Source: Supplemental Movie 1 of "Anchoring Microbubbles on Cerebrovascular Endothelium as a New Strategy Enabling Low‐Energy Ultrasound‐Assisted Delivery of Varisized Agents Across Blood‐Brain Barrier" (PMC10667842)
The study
The authors make gas-filled (perfluoropropane) microbubbles about 2 µm wide, with a siloxane-crosslinked surface, for use with low-energy diagnostic ultrasound at the blood-brain barrier in mice. One version (ApoER-Pep-MB) carries a peptide designed to bind apolipoprotein E receptors on brain microvessel cells; the control version (MB) has no peptide.

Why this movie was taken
It is one of a pair, one for each microbubble type, filmed in brain vessels of living mice by real-time intravital two-photon/confocal microscopy after intravenous injection. Blue: carboxylate-modified FluoSpheres marking the blood vessels. Red: microbubbles labelled with DiI; red over blue looks pink or magenta. Single panel. The file has no label saying which microbubble was injected; it is probably the peptide-carrying one, but this is not certain. No clock or scale bar is printed and the frame interval is not given; the related figure covers roughly the first 10 min after injection.

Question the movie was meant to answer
How do the injected microbubbles behave inside brain vessels over time, and where is their signal found?

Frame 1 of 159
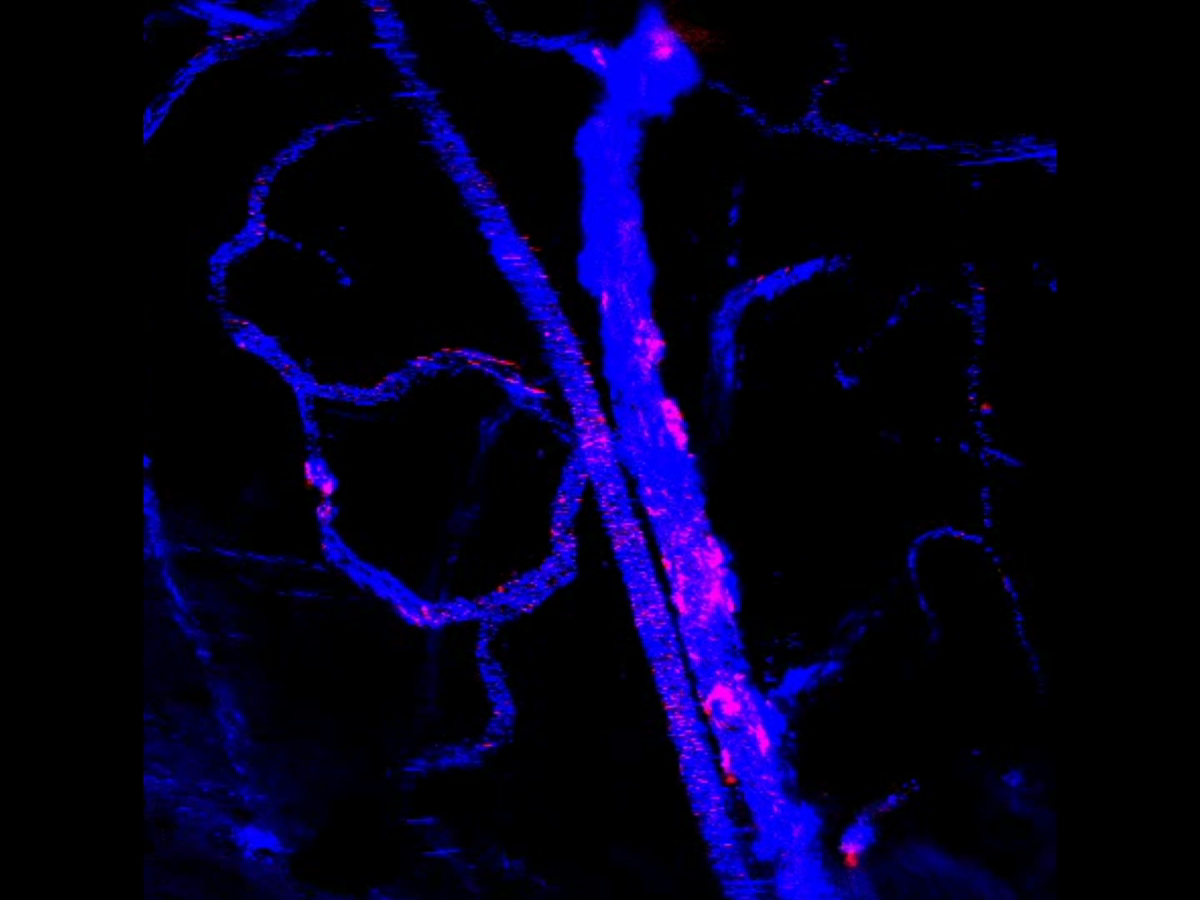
Blood is carrying DiI-labelled microbubbles through the brain's vessels, and some DiI is already gathered in patches, so the recording starts after the bubbles have arrived. A broad, uneven vessel, probably a venule, runs beside a narrower, straighter one, probably an arteriole, with thin winding branches and capillary-sized segments around them. In brain vessels generally, tight junctions and low vesicle traffic make the endothelium a barrier. Bubbles about 2 µm wide should fit through capillaries but not slip between intact endothelial cells. The experiment asks whether they simply circulate or are held at the wall, as binding to ApoE receptors would favour if these are the peptide-carrying bubbles.

In the narrower vessel and the looping branch, DiI appears as fine dashes scattered among the FluoSpheres, as expected if flowing particles cross the scan line only briefly. In the broad vessel, DiI forms larger patches, several along its margins, and the FluoSphere signal is more continuous, suggesting slower flow or particles held in place. A small branch also holds a compact cluster. These patches could be wall-bound bubbles, slow-moving aggregates, or dye taken up by endothelial cells or leukocytes; one frame cannot separate these. Nearly all DiI overlaps the vessels, so there is no clear sign of leakage into tissue.

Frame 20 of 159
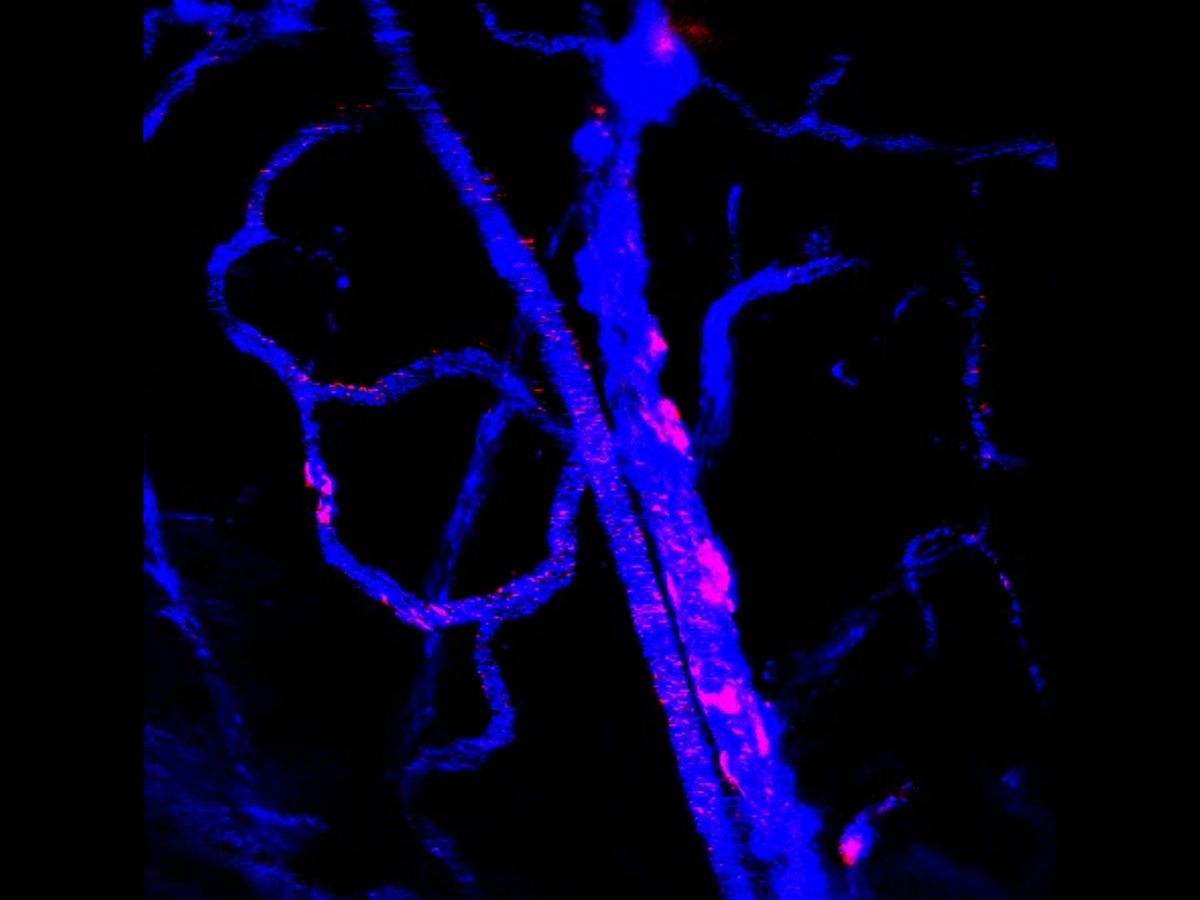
The DiI-labelled material now separates into two populations, one travelling with the blood and one held in place. The largest patches along the venule's margin and the compact cluster in the small branch keep their positions throughout, while the fine dashes in the arteriole and loop are redistributed from frame to frame. This makes freely drifting aggregates unlikely for the main patches, and favours adhesion to endothelium or capture by wall-attached leukocytes. The probable venule's slower flow would give either more time to form bonds. Carboxylated beads are also readily taken up by phagocytes, so DiI overlapping FluoSpheres does not by itself show endothelial binding.

The held load stays level through frame 19. At frame 20 the small-branch cluster brightens by about half in one step, mostly in its lower part, and the deposit in a short vessel beside the lower venule brightens too. New arrest is possible, but so is a refocus or an unrecorded pause. Some venule patches change outline, and short streaks come and go beside one of them, perhaps slow-moving material passing or briefly catching. A faint DiI spot just outside the venule's bulge persists without spreading, so leakage is not evident.

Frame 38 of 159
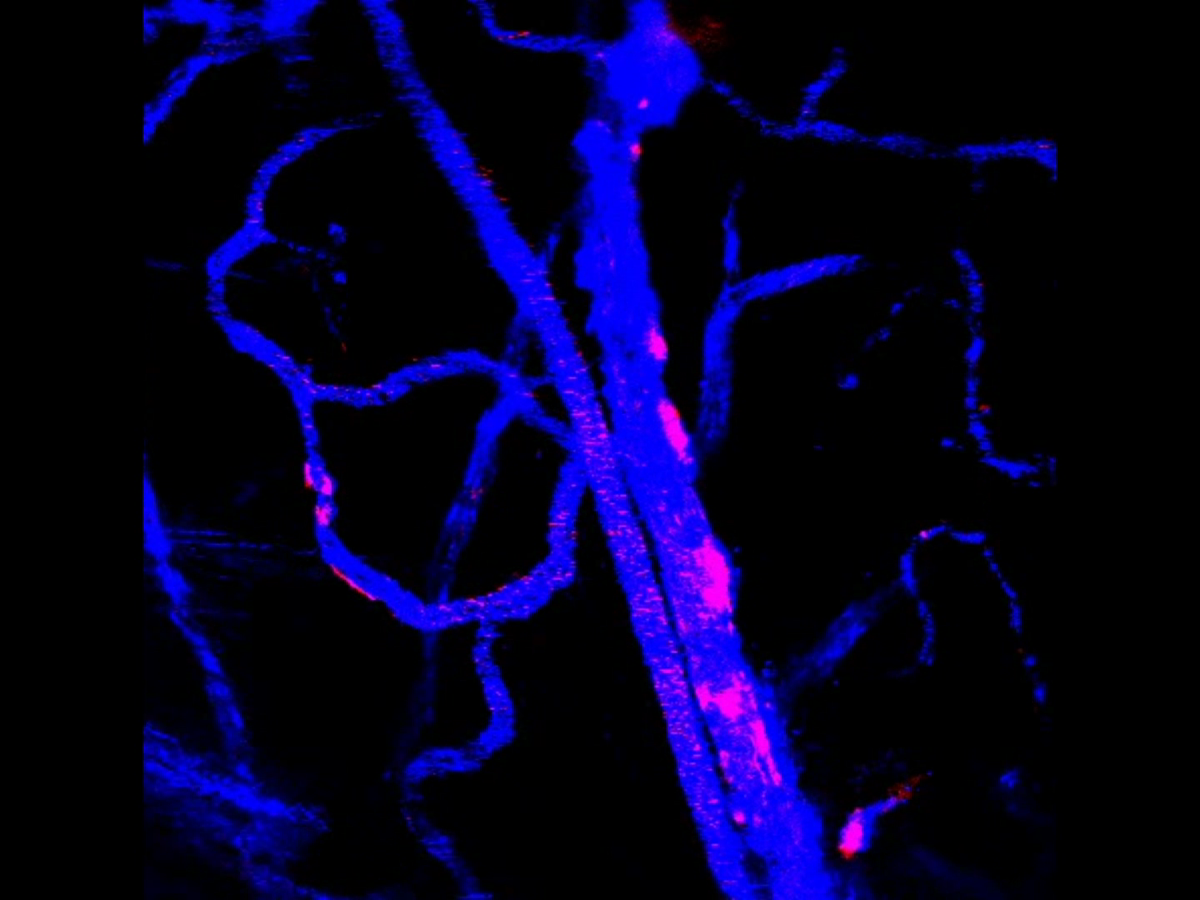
The endothelium, or cells attached to it, keeps holding the main DiI deposits while blood continues to flow past them. The venule-margin patches and the cluster in the small looping branch stay put, so this retention outlasts many passages of circulating bubbles, whose dashes still change constantly in the arteriole and loop.

Next to that cluster, DiI repeatedly forms thin streaks along one side of the branch. They change length and position, and the latest hugs the outer wall. This fits material creeping or briefly catching in the slow layer near the wall, rather than steady growth of a deposit. FluoSpheres look smoother here than in the opposite arm, so the cluster may be slowing flow locally, but both sides remain filled and the branch is not visibly blocked.

The venule's load changes little through frame 37. At 38 its lower patches look fuller, small spots appear near the bulge while DiI inside the bulge fades, and the deposit in the short vessel beside the lower venule brightens by about a quarter. Other vessels change at the same moment, as across a refocus or an unrecorded pause, so these gains may be real arrests but their timing was not filmed.

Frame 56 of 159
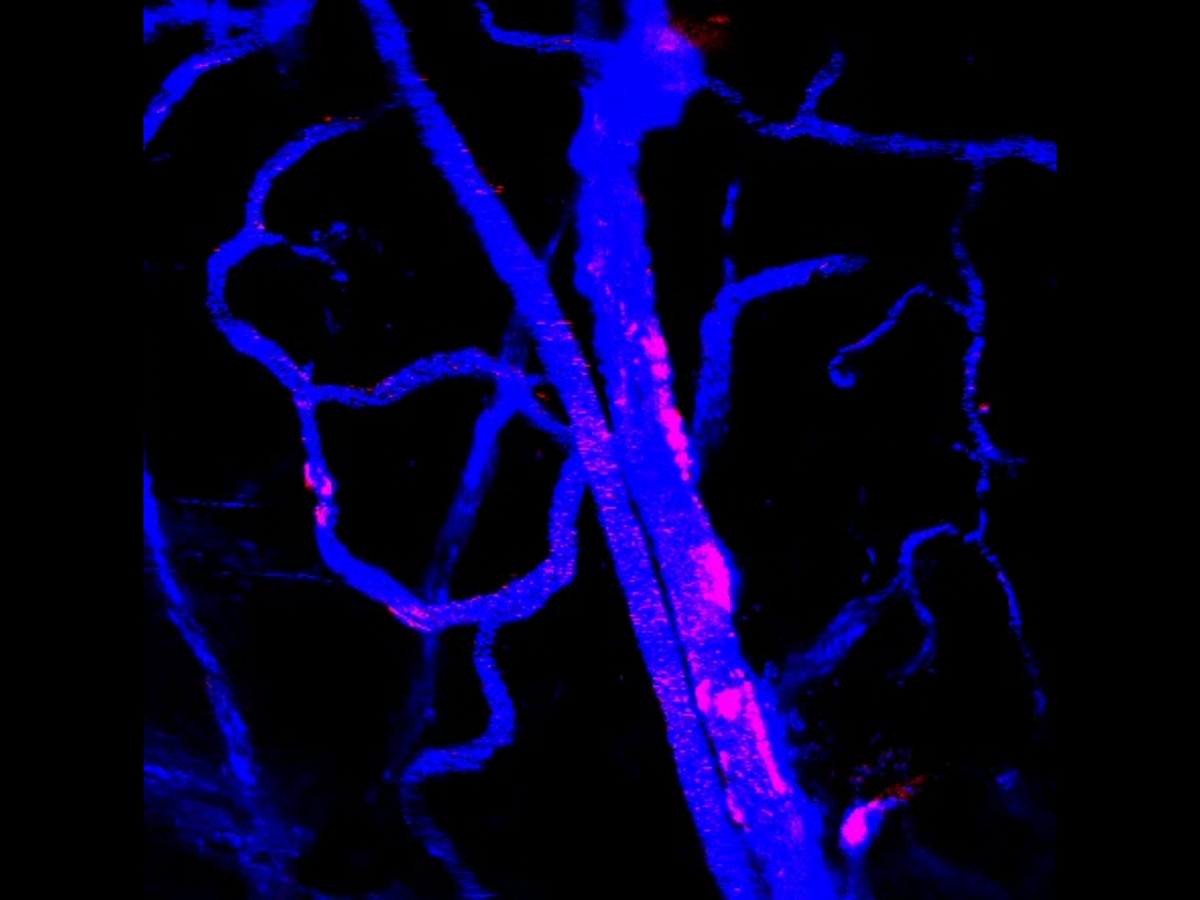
The venule wall now holds DiI along more of its length. The two separate upper patches stay anchored while the gap between them fills over several frames, forming a nearly continuous beaded row by about frame 54. The strongly labelled venular area rises by roughly a third from frame 38. Spots and short streaks show up beside the upper patch before the row forms, so new material may be catching next to what is already held. A longer streak on the arteriole-facing side at frame 46 is gone one frame later, so it was passing rather than held. Each bead is roughly as wide as a capillary, more than a single 2 µm bubble should be, which suggests bubble clusters or cells carrying dye.

The cluster in the looping branch is in the same place and equally bright at frames 38 and 56, so a focus or brightness shift across the whole field is a poor explanation for the venule's gain. Short streaks recur further along that branch, supporting transient catching there.

Outside the clearly filled vessels, faint grains carrying FluoSpheres and some DiI appear beside the short vessel near the lower venule. Phagocytes around the vessel, or cells in an unresolved branch, could hold both. DiI beside the bulge strengthens slightly without spreading, so barrier crossing is not shown.

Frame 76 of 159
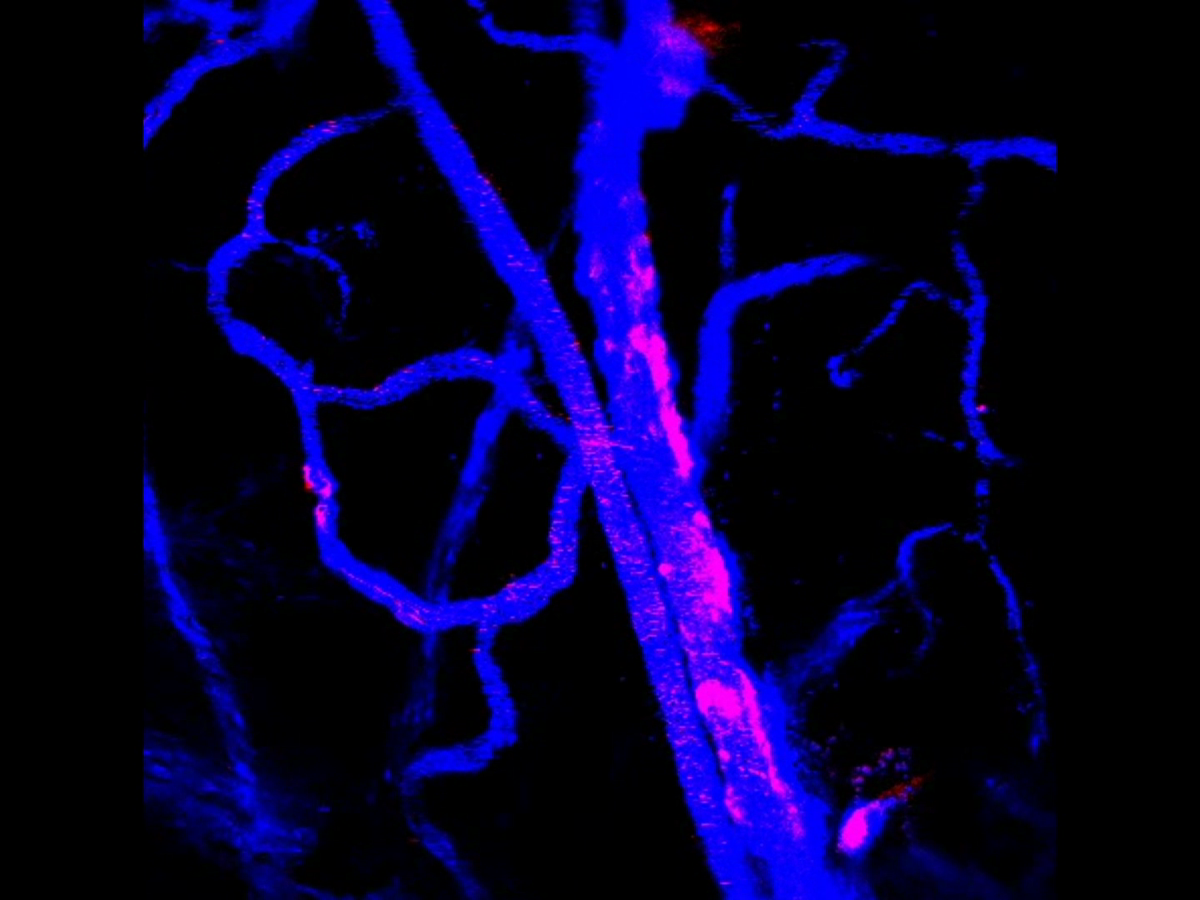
The venule wall keeps its DiI load and captures more. A compact spot appears on the side facing the arteriole by frame 63 and stays in place to the end, while dashes in the arteriole keep changing. Arrest there is likely, by a bubble cluster or a dye-carrying leukocyte, since leukocytes generally adhere in venules rather than arterioles or capillaries (PMC5438556). The beaded row on the opposite margin merges into a more continuous band, with further patches above it. Much of the interval's gain arrives at frame 74 in one step, so a refocus or pause may hide how it built up.

In the looping branch the cluster holds. The outer-wall streak vanishes, then returns at about the same bend, suggesting that bend repeatedly slows passing material without firmly retaining it.

DiI also builds up beyond the clearly filled lumen. The grains beside the lower short vessel stay fixed and gain DiI along with FluoSpheres, as expected if phagocytic cells or an unresolved vessel were collecting both. DiI beside the bulge brightens, but so does DiI within it. A few FluoSphere dots lacking obvious DiI appear in the tissue next to the venule by 74–76. None of this separates crossing of the barrier from material in unseen vessels or wall cells.

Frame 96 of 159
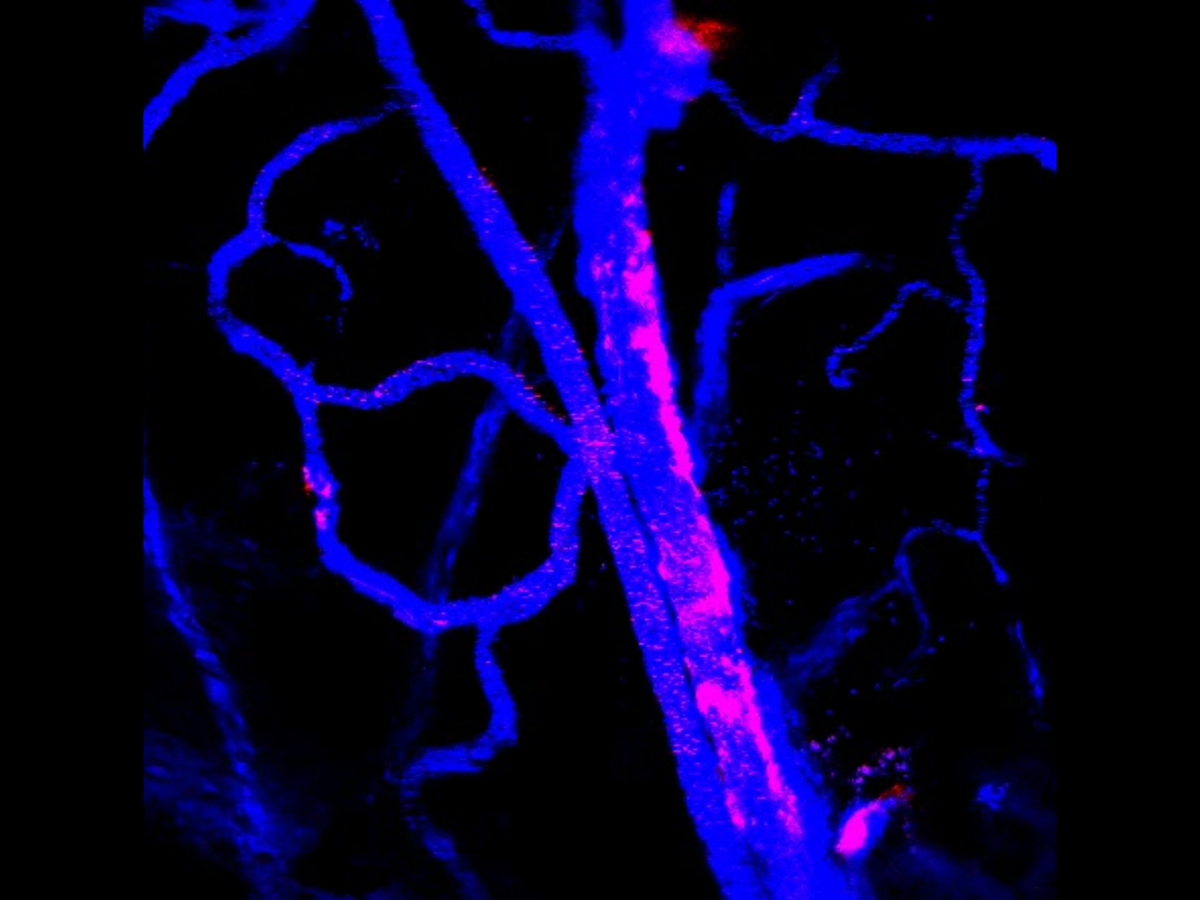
The venule wall gains DiI, and the separate deposits along the margin away from the arteriole now join. From frame 92 a thin line of DiI bridges the upper band and the patch below it along the wall, and it persists at 96. Bubbles, or cells carrying them, may be filling in between material already held. The gain, about 40% in strongly labelled venular area since frame 76, comes mostly in one step at 92, together with changes in many vessels. A refocus or unrecorded pause is therefore likely there. Yet the looping-branch cluster only returns to the brightness it had at earlier steps, so refocusing alone does not readily explain the venule's larger load. The arteriole still carries changing dashes without building a band.

Outside the vessels, FluoSphere dots become obvious at the same step, densest in the tissue next to the venule. Most change position between frames and lack obvious DiI, whereas the mixed grains by the lower short vessel stay fixed. Beads moving in fluid outside the venule could do this, but a newly entered focal plane could also reveal particles already there. DiI just beyond the bulge's FluoSphere outline strengthens gradually, through dye in the wall, an unfilled side vessel or local escape.

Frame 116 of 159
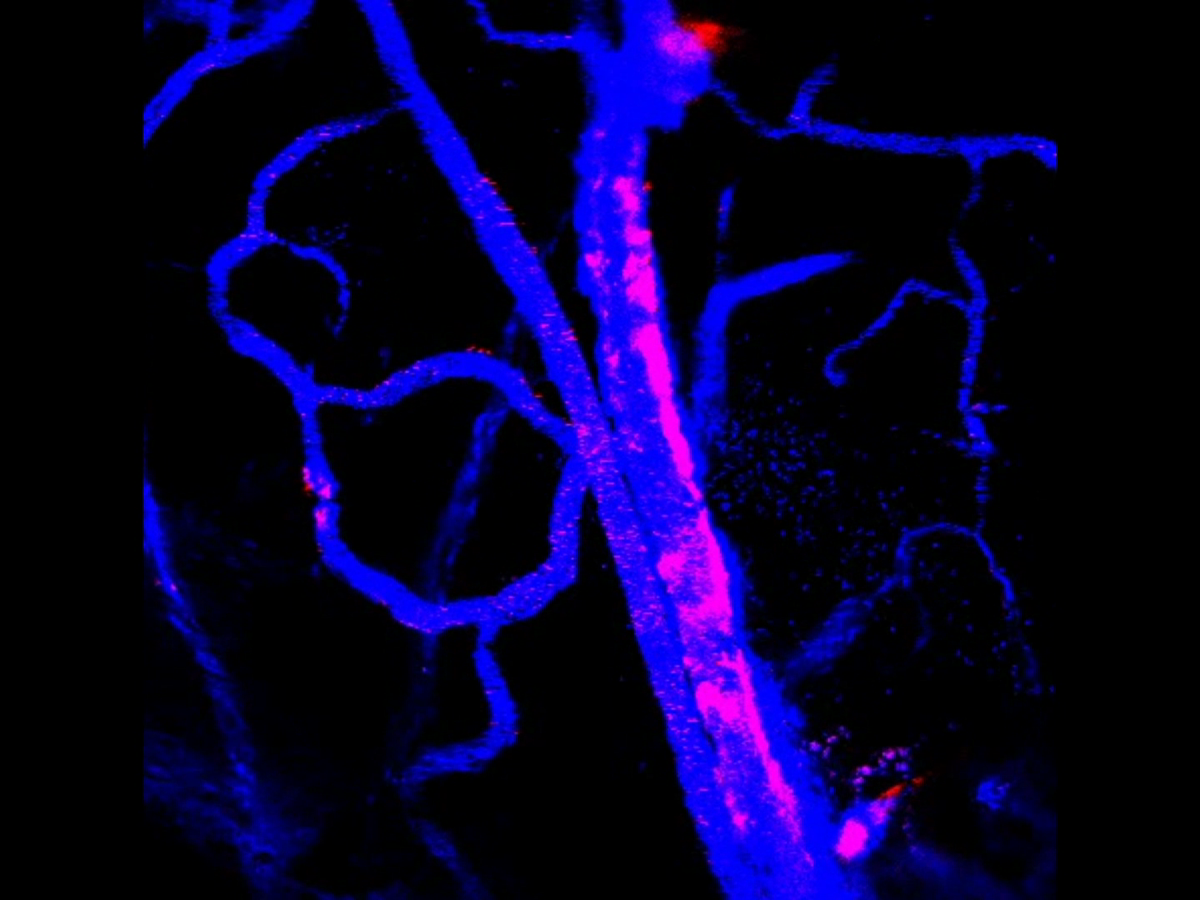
The venule wall keeps its DiI and gains more. Through frame 109 only a thin thread links the upper band to the patch below. At 111 the patch is denser and reaches up to the thread, and beads appear at the upper end of the row; both remain at 116. Bubbles or dye-carrying cells catching beside material already held would explain this, while the arteriole's changing dashes still form no band. The load is nearly level before and after 111, so the capture itself may fall in a recording pause. FluoSpheres extend beyond the band's outer edge, so much of the deposit may lie on the upper or lower wall, or on leukocytes inside the lumen.

The FluoSphere dots beside the venule also increase, roughly doubling at 111. They are too distinct for detector noise, and their pattern changes from frame to frame, so they behave like mobile particles rather than beads stuck in tissue. Local bead leakage is possible; particles in fluid outside the vessel, revealed by a change of depth, are another. None carries strong DiI, giving little support for bubbles crossing there.

DiI beyond the bulge's filled outline keeps strengthening until about frame 110 while staying local. The mixed grains by the lower short vessel and the looping branch's cluster remain fixed.

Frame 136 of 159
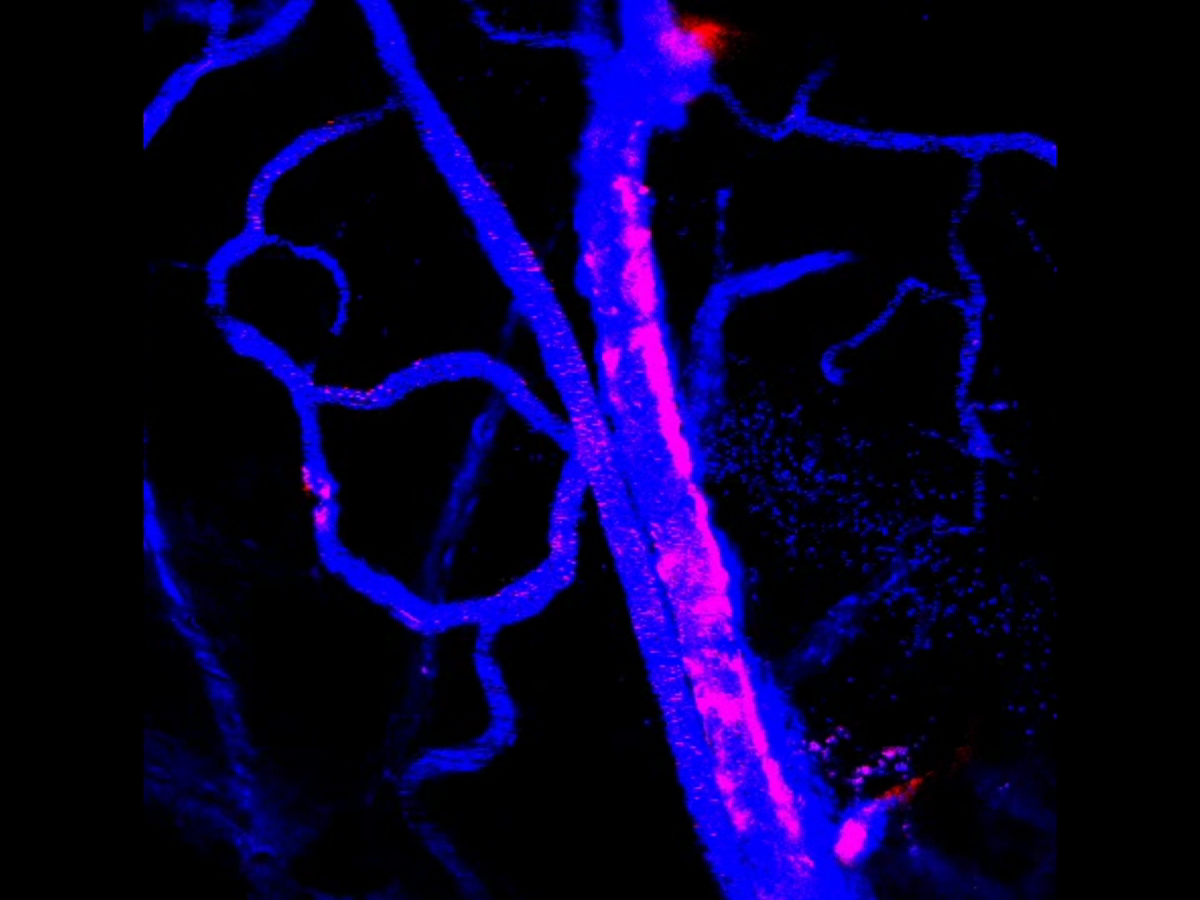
The venule wall still holds its DiI, and the weak link in its band fills in. The thin thread joining the upper band to the lower deposit thickens at frame 129 and stays thick, as expected if bubbles or dye-carrying cells keep lodging beside held material. An oval patch on the arteriole-facing side is also distinct from 129 and keeps its place. Both changes fall at another whole-field step, so their onset was not filmed. The cluster in the looping branch stays anchored. Dashes recur in that loop's upper arm at frames 133 and 136, probably passing material.

Outside the venule, the field of FluoSphere dots about doubles and extends outward to the distal capillaries. The arching capillary there breaks into segments at 126, fills again at 129–131 and is incomplete at 136, so its flow or focus is intermittent rather than steadily lost. Spread of escaped beads away from the venule could explain the widening field. The tissue there also shifts slightly relative to the rest of the view, so local tilt or swelling may bring other depths into focus. The dots still lack obvious DiI, so bubble crossing is not supported here.

A faint DiI strand beyond the lower short vessel becomes clearer at 129 and remains, but it could lie inside a poorly filled vessel.

